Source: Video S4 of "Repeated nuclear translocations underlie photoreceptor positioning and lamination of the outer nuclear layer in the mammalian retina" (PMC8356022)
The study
The authors film photoreceptors in living retinae explanted from young mice, track the position of their nuclei over time, and use drugs and gene knockdown to test what cytoskeletal and motor proteins do in these cells.

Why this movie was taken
It is one of several single-cell examples in the basic description of untreated rods. The retina is from a postnatal day 3 Nrl.GFP+/+ mouse, in which GFP (green) is made specifically in post-mitotic rods. The nucleus fills most of the rod cell body, so cell body position is taken as nuclear position. A red dot marks the nucleus of one highlighted rod. Two-photon time-lapse, single narrow panel; nuclear motility recordings were taken every 10 min at 37°C. The printed clock is hh:mm and runs from 00:00 to 09:50. Scale bar 10 µm. The caption does not state which end of the frame is apical.

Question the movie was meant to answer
Does the position of the marked rod nucleus change during the recording, and if so in which direction, how far and how fast?

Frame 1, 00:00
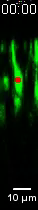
The postnatal day 3 retina is still building its photoreceptor layer. New rods switch on Nrl, and so GFP, after their last division, while progenitors, other neurons and Müller glia around them stay unlabelled. From other work, young rods are bipolar: an apical process is anchored by adherens junctions with Müller glia at the outer limiting membrane (PMC3299663), and a basal process reaches toward the future synaptic layer. The nucleus lies between them and could be moved within the cell by microtubule motors such as dynein and kinesin (PMC7951903), actomyosin contraction or crowding from neighbours. By tracking one untreated nucleus, the experiment asks which way it travels, and whether in steady drift or in bursts.

At the start, the marked rod is a slender spindle about 4 µm wide, and its nucleus sits roughly 22 µm from the tip of a tapering process. That tip ends at about the same level as neighbouring rods' processes, so this edge is probably the apical surface and the dim opposite side probably basal, although the caption does not confirm it. Neighbouring rods lie at several depths, fitting a layer still being assembled. A second bright lobe beyond the marked soma could be its basal process or an overlapping rod. One frame cannot show whether the nucleus is moving or resting.

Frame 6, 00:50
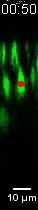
The marked rod's nucleus has made at most a small move away from the presumed apical surface and is now pausing. It sits about 2 µm deeper than at the start. After a slight apical shift in the first 10 min, it stepped back past its starting level by 00:30 and has held there since. The apical process tips and the neighbouring soma also shifted basally at times, so part of this is probably tissue movement carrying the rods together, and a motor-driven step within the cell is not established.

The soma stays a compact spindle attached to its long apical process, as expected if the cell remains anchored while its nucleus idles. From 00:30 a second labelled profile lies alongside that process, probably another rod entering the optical plane, though a change in the process itself is possible.

The lobe below the soma was gone by 00:10 while the soma kept its form, so it was more likely an overlapping rod than a stable basal process.

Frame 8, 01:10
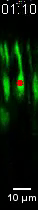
The marked rod's nucleus is still pausing. It drifts only about 0.5 µm toward the presumed apical surface, and neighbouring somata and process tips wobble by as much or more between frames, so this is not a directed step. Whatever forces act on the nucleus are probably balanced for now, or not strongly engaged; the movie cannot tell these apart.

The rod's anchorage is now easier to see. By 01:10 the second labelled profile has gone, leaving one thin, unbroken process from the apical edge to the soma, roughly 23 µm from tip to nucleus. Because the process persists while the extra profile disappears, the profile was more likely another rod passing through the optical plane than a swelling of this cell. The process is only about 1.5 µm wide, well under the width of the soma, so any later apical travel would require the nucleus to widen it or squeeze into it. No basal process can be resolved below the soma.

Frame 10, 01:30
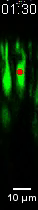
The marked rod's nucleus has left its pause and is moving toward the presumed apical surface. It advances about 4 µm by 01:20 and another 2 µm by 01:30, roughly 0.3 µm/min overall. The first step is probably the cell's own, because neighbouring somata and the process tips barely moved then. Some of the second is probably shared, since nearby somata also shifted apically.

The nucleus travels along its apical process: the tip-to-nucleus distance falls from about 23 to 17 µm, and soma now occupies what had been thin process. The soma's apical shoulder advances farther than its trailing edge, so the cell body lengthens, but this does not separate pulling from pushing. Dynein acting on apically oriented microtubules or actomyosin squeezing from behind could both do this.

By 01:30 the remaining process is bent and looks interrupted. It may be buckling as the nucleus approaches, or partly leaving the optical plane; its tip stays near the apical edge, so detachment is not indicated.

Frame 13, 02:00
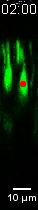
The marked rod's nucleus has reversed and is moving basally. It retreats about 3 µm by 01:40, slows to about 1 µm over the next 10 min, then moves nearly 3 µm more by 02:00, averaging about 0.2 µm/min. This cancels the apical excursion and returns the tip-to-nucleus distance to about 24 µm. The motion is mainly the cell's own, because process tips hold their level while the neighbouring soma edges slightly apically.

The soma stretches at 01:50, with its apical shoulder high while its basal end advances, then becomes a teardrop with a tapering apical end. The body may have been pulled from the basal side, or squeezed apically, before its apical part followed; an overlapping rod could also create the long shape. Plus-end-directed kinesin, apical actomyosin contraction, elastic recoil or neighbour pressure could each drive the retreat.

Two profiles now lie above the soma, so which is its process is uncertain; the gap below them does not establish detachment.

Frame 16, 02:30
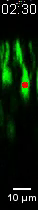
The marked rod's nucleus has stopped its basal run and is pausing again at about its pre-excursion depth. It edges about 1 µm apically by 02:10, returns by 02:20 and ends only about 0.5 µm deeper than at 02:00, with no sustained direction. The apical trip therefore did not lead to a lasting change of position. The pause fits balanced or disengaged forces, or elastic resistance from the anchored cell, which the movie cannot separate.

The rod's attachment is clearer: a thin thread joins the soma to the slanting profile above by 02:10, and by 02:30 it forms a thicker, continuous process to the apical edge. This weakens the detachment reading; the earlier gap was probably process too thin or out of plane.

The neighbouring rod behaves differently: its basal edge withdraws about 5 µm apically by 02:10 and then holds, leaving a shorter, broader soma. Process tips barely shift, so this is not whole-tissue drift; the soma may have contracted or tilted, or an overlapping cell left the plane.

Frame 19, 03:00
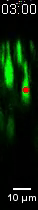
The marked rod's nucleus has left its pause and is moving basally again, after a brief apical step. It rises nearly 3 µm by 02:40, loses that by 02:50, then goes about 3 µm deeper by 03:00, a retreat of roughly 0.3 µm/min. It now lies about 27 µm below the apical tips, its deepest position so far. The tips stay nearly level and the neighbouring soma extends basally while the marked nucleus rises, so these moves are largely the cell's own.

The rod's apical shoulder broadens during the rise, then withdraws about 10 µm during the retreat and leaves a thin process, while its basal end advances about 4 µm, roughly 2 µm beyond its 02:30 level. The whole cell body is therefore translocating, and its apical part empties faster than its basal end advances. Apical squeezing would produce this, though a basal pull or elastic recoil could look the same, and overlap with another rod may exaggerate the broad shoulder.

By 03:00 this process ends beside, not clearly within, the brighter apical profile, so the continuity inferred at 02:30 is less certain; overlap with another rod remains possible.

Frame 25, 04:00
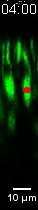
The marked rod's nucleus has slowed its retreat and is pausing near its deepest level. It wavers by 1-2 µm, creeping to its basal extreme at 03:40, about 29 µm below the apical tips, and then easing back, with no net displacement by 04:00. The basal position reached at 03:00 has therefore held for an hour.

The neighbouring rod now makes the large move. Its soma edges 2-3 µm apically and rounds up by 03:20-03:40, then travels about 10 µm basally in 20 min, roughly 0.5 µm/min, leaving thin process above it. Apical tips stay level and the marked nucleus eases apically meanwhile, so this is not tissue drift. Abrupt basal bursts thus occur in adjacent rods out of step, favouring forces within each cell or local crowding; the mechanism remains open.

From 03:40 the marked rod's slender process separates from the brighter apical profile, which more likely belongs to another rod; the continuity noted at 02:30 was probably overlap.

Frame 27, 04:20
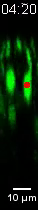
The marked rod's nucleus has left its basal pause and is creeping back toward the presumed apical surface. It rises about 1 µm by 04:10 and nearly 2 µm more by 04:20, about 0.14 µm/min, well below its apical run near 01:20. Neighbouring somata at two other depths rise by a similar 2-3 µm, mostly together in the second step, while the apical tips stay nearly level. Much of this is therefore probably shared deformation of the cell-body layer, rather than a motor-driven move specific to this rod. Simultaneous cell-autonomous movements are possible but less likely.

The marked soma's basal end draws in first, while its apical shoulder holds; the shoulder then advances. That order would fit a push or squeeze from behind, but the changes are small.

The slender apical process now runs unbroken into the soma, while the bright profile beside it shortens independently, strengthening the view that this profile belongs to another rod.

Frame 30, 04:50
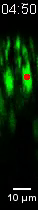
The marked rod's nucleus has turned its slow apical creep into a clear run. It hesitates until 04:30, then rises about 2 µm by 04:40 and nearly 3 µm more by 04:50, roughly 0.25 µm/min. It now lies about 22 µm below the apical tips, so the whole basal displacement held from 03:00 to 04:00 has been undone and the nucleus is back at about its starting depth in the cell.

The shared deformation suspected at 04:20 does not explain this run. The neighbouring soma rises first, then drops about 2 µm basally as the marked nucleus makes its largest step, while a deeper soma drifts basally. The tips shift apically by only about 1 µm.

The soma's basal end draws in about 2 µm by 04:40 while its apical shoulder moves half as far; both then advance together, the shoulder pushing nearly 3 µm into the process. A slight lead at the rear fits actomyosin squeezing from behind, but dynein pulling or crowding by descending neighbours remains possible. The thin process newly visible beside the soma probably belongs to another rod.

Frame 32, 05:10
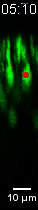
The marked rod's nucleus has lost its clear apical run and is now mostly moving with its surroundings. It slips about 1 µm basally by 05:00, then rises about 2 µm by 05:10, a net gain of only 1 µm that leaves it about 21 µm below the apical tips. A deeper soma follows the same down-then-up path, and the adjacent rod also rises during the second step while the tips stay nearly level. Shared deformation of the cell-body layer therefore probably accounts for much of this movement, although simultaneous forces within each cell remain possible.

The marked soma's basal end draws in by roughly 3 µm while its apical shoulder holds, so the cell body shortens. This fits squeezing from behind against a narrow process, but tilting out of plane could look similar.

The adjacent rod's process becomes thick and continuous with its soma by 05:00, before its basal end withdraws. Cytoplasm may be shifting apically, or the process may simply have entered the optical plane.

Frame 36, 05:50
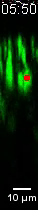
The marked rod's nucleus has given up part of its apical gain and then turned back. It moves about 2 µm basally by 05:20 and 1 µm more by 05:30, then eases apically by about 1.5 µm, ending 1.5-2 µm deeper than at 05:10. The first step is shared with the adjacent and deeper somata, which descend by as much or more, but the tips shift only about 0.5 µm. The nucleus therefore does move away from its anchored tip, probably as the cell-body layer deforms or as several rods move alike. The second is more likely the cell's own, since those neighbours edge apically.

The slender process now runs unbroken from the soma into the slanting apical profile, so the rod probably remains anchored. The apical shoulder thins by 05:40, consistent with apical squeezing or basal pulling. A faint thread trails below the soma at 05:30-05:40, possibly its basal process, though it is lost by 05:50.

A second rod soma appears alongside at 05:40 and brightens nearly in place, so it probably entered the optical plane. Crowding from it could nudge the marked nucleus, but the basal move came first.

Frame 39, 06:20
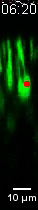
The marked rod's nucleus has resumed moving basally, in one quick step followed by near rest. It drops nearly 3 µm by 06:00, about 0.3 µm/min, then sinks only about 0.5 µm more by 06:20. It now lies about 25 µm below the apical tips, some 4 µm short of the depth it reached at 03:40. The tips also sink about 1 µm in the first step, so part of it is shared, but the adjacent and deeper somata move less than the marked one.

The rod soma pressed alongside descends with it, and their basal ends advance by similar amounts. This is probably local coupling, with one soma dragging or displacing the other, or both pushed by an unlabelled neighbour. Similar forces within each cell could also do it.

By 06:20 the companion shows its own thin process, converging apically with the marked rod's, which supports a separate cell. The marked rod's process has stayed attached while lengthening as the soma leaves it, fitting an anchored cell whose nucleus travels inside. Whether apical squeezing or basal pulling drives this remains open.

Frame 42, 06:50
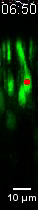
The marked rod's nucleus has reversed again, in a brief apical step that is already partly undone. It sinks about 0.5 µm by 06:30, rises nearly 3 µm by 06:40 (about 0.3 µm/min), then slips back about 1 µm, ending roughly 23 µm below the apical tips. The tips sink by nearly 1 µm during the rise, so the step is not tissue drift and within the cell is slightly larger than it looks.

The companion rod goes the other way: its basal end advances about 3-4 µm by 06:40, and two overlapping somata become staggered. The local coupling suggested at 06:20 was therefore transient at most. The companion starts down first, so its passage could have displaced the marked nucleus apically, but independent forces in each cell fit equally well.

The marked soma's apical shoulder pushes into a process that now runs thick and unbroken to the apical edge, supporting continued anchorage, although the companion's converging process may add to that thickness. The adjacent rod's soma also shifts basally; the gap above it by 06:50 probably reflects thinned or out-of-plane process rather than detachment.

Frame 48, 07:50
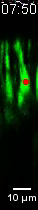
The marked rod's nucleus makes a slow basal-then-apical excursion and ends where it began, about 23 µm below the apical tips. It sinks nearly 2 µm by 07:10, rises about 2 µm by 07:40 (roughly 0.07 µm/min), then slips back about 0.5 µm. The descent is largely shared: the adjacent and deeper somata sink too, and the tips dip about 1 µm at 07:10. The deeper soma also rises during the return, but the adjacent rod's basal end stays down, so that phase is less clearly a common movement.

The marked soma's apical shoulder pushes about 3-4 µm into the process by 07:40, farther than the nucleus travels, leaving a long taper. Cytoplasm may be flowing apically ahead of the nucleus, driven by squeezing from behind or an apical pull, although an overlapping rod could add to that shape.

The adjacent rod's process runs unbroken to its soma by 07:50, supporting the earlier view that its gap was thin or out-of-plane process, not detachment.

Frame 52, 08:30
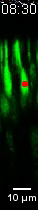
The marked rod's nucleus is nearly at rest, with a weak basal drift. It sinks about 0.5 µm, rises 1 µm by 08:10, then sinks nearly 2 µm by 08:30 (roughly 0.1 µm/min), ending about 24 µm below the level apical tips. The late descent is not shared: a deeper soma climbs steadily by about 5 µm over the 40 min. The adjacent rod's basal end draws in only about 1 µm by 08:00, holds, and draws in about 1 µm more by 08:30, when its body also broadens several micrometres up its process. Apical and basal movements thus coexist among rods, favouring local or cell-specific forces over tissue drift.

The companion's basal lobe fades almost in place while its strand beside the marked soma dims, so that rod is probably leaving the optical plane. Without it, the marked cell is a clean teardrop with a tapering, unbroken apical process, supporting anchorage. Some of the long shoulder seen by 07:40 was therefore probably overlap, which weakens the suggested cytoplasmic flow.

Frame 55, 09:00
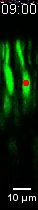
The marked rod's nucleus is idling, carried back and forth largely with its surroundings. It rises about 1 µm by 08:40, drops about 2 µm by 08:50, then regains nearly 2 µm, ending within about 0.5 µm of its 08:30 level and still about 24 µm below the apical tips. The tips, the adjacent soma and a deeper soma all rise and then fall with it over the first 20 min, so roughly the first step and half of the second are probably shared tissue movement. The basal drift noted at 08:30 has not continued.

The last apical step is not shared by the tips, but the marked soma's basal end does not draw in and its apical shoulder does not advance. The nucleus may have shifted inside a still cell body, or the step may lie within tracking error. The apical process thins where it meets the soma but remains connected, fitting continued anchorage.

The adjacent rod's apical shoulder bulges into its process by 09:00 while its basal end stays put, perhaps from redistributed contents or a tilt into the optical plane.

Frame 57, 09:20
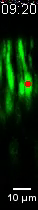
The marked rod's nucleus is still idling. It holds its depth to 09:10, then slips about 0.5 µm basally while the tips edge apically, so it remains roughly 24-25 µm below them. There is no directed run, and the soma's basal end barely moves. The process stays connected, fitting continued anchorage.

A second rod soma appears beside it at 09:10 and is brighter by 09:20, with a thin process of its own. It is probably the companion that faded by 08:30 coming back into the optical plane, since the rods and their tips also shift sideways together by about 1 µm. Both its ends then shift about 2 µm apically with its length unchanged, so the whole soma is rising rather than contracting, partly shared with the tips' shift of nearly 1 µm. The marked nucleus scarcely responds, which argues against strong coupling between them here.

The adjacent rod's basal end withdraws about 3 µm by 09:10, then regains about half, and its body slims. The bulge noted at 09:00 was therefore transient, and a changing optical section probably contributes.

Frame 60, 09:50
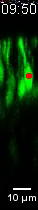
The marked rod's nucleus has stopped idling and ends the movie in an apical run. It rises about 2 µm by 09:30, then about 1 µm per frame, totalling 4-4.5 µm at roughly 0.15 µm/min. The tips and the deep edge of the adjacent rods also rise 1-2 µm, so part is shared, but tip-to-nucleus distance still falls from about 25 to 21-22 µm.

The soma's apical shoulder and basal end advance together and the process stays attached, so the whole cell body is translocating. Dynein pulling and actomyosin pushing both fit. The companion's apical end rises briefly, then drops as its soma shifts slightly basally, echoing the opposed movement at 06:40; mutual displacement is possible.

The adjacent rod's bright soma vanishes by 09:30, more likely out of the optical plane than 10 µm apically in one step.

Over nearly 10 h, the nucleus ranges about 17-29 µm below the tips but ends about 2 µm apical of its start, and within 1 µm of its starting depth below the tips: reversible excursions, with little net displacement.

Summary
Newborn rods in this postnatal day 3 retina are slender cells whose nuclei shift along the apical-basal axis while an apical process, probably anchored at the outer limiting membrane, stays in place. In other work, dynein and kinesin position photoreceptor nuclei (PMC7951903), and actomyosin could also drive such movement; this untreated movie cannot tell which acts here.

The marked nucleus alternated pauses with short runs. It idled until 01:10, ran apically until 01:30, then returned basally by 02:00. After a pause it sank to about 27 µm below the apical tips by 03:00 and stayed deep until 04:00, reaching about 29 µm at 03:40. It then climbed until 05:10, most clearly from 04:30 to 04:50, went basally by 06:00 and briefly apically at 06:40. It mostly drifted or idled from 06:50 to 09:20, before a final apical run. Some steps were shared with neighbouring rods and the tips, but many were not. The apical process mostly remained traceable; apparent gaps were more likely overlap or optical-plane changes than detachment.

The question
Yes, the position changes, in both directions. The nucleus ranged about 17-29 µm below the apical tips. Short runs covered about 3-6 µm at 0.15-0.3 µm/min, including an apical run at 01:10-01:30, a basal return at 01:30-02:00, a basal step at 02:50-03:00 and an apical run at 04:30-04:50. The largest excursion was the interrupted apical climb from 03:40 to 05:10, about 10 µm in the frame and 8 µm relative to the tips, at about 0.1 µm/min. Net displacement was small: about 2 µm apical in the frame from 00:00 to 09:50, and less than 1 µm relative to the tips. The answer is clear for movement and reversal, but partial for exact cell-autonomous speed, because tissue shifts (the tips themselves wander by about 3 µm), overlapping rods and 10 min sampling add error. Apical and basal are inferred from the process tips.

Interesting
1. Adjacent rods sometimes move oppositely: the companion descends as the marked nucleus rises at 06:40, and less clearly near the end. Crowded somata may displace one another. Confidence is low, since they also descended together at 06:00. Sparse multicolour labelling in 3D, with laser ablation of one partner, would test this.

2. The soma's basal end tends to lead its apical shoulder at 04:10-04:40. This could reflect actomyosin squeezing from behind. Confidence is low, because the lead is only about 1-2 µm, tilt or overlap can mimic it, and the final run lacked this order. Imaging a myosin II reporter with a nuclear marker, then inhibiting myosin, would test it.

3. An adjacent rod's soma moved about 10 µm basally at 03:40-04:00 (0.5 µm/min) while the tips stayed level and the marked nucleus eased apically. Rods may switch into a faster mode, triggered cell by cell: in another single-rod recording from the same study a nucleus travelled about 50 µm apically in 50 min, so the marked rod probably stayed in a slower, back-and-forth regime. Confidence is moderate; another rod entering the plane is possible here. Faster volumetric imaging with kinesin or dynein perturbation would test it.

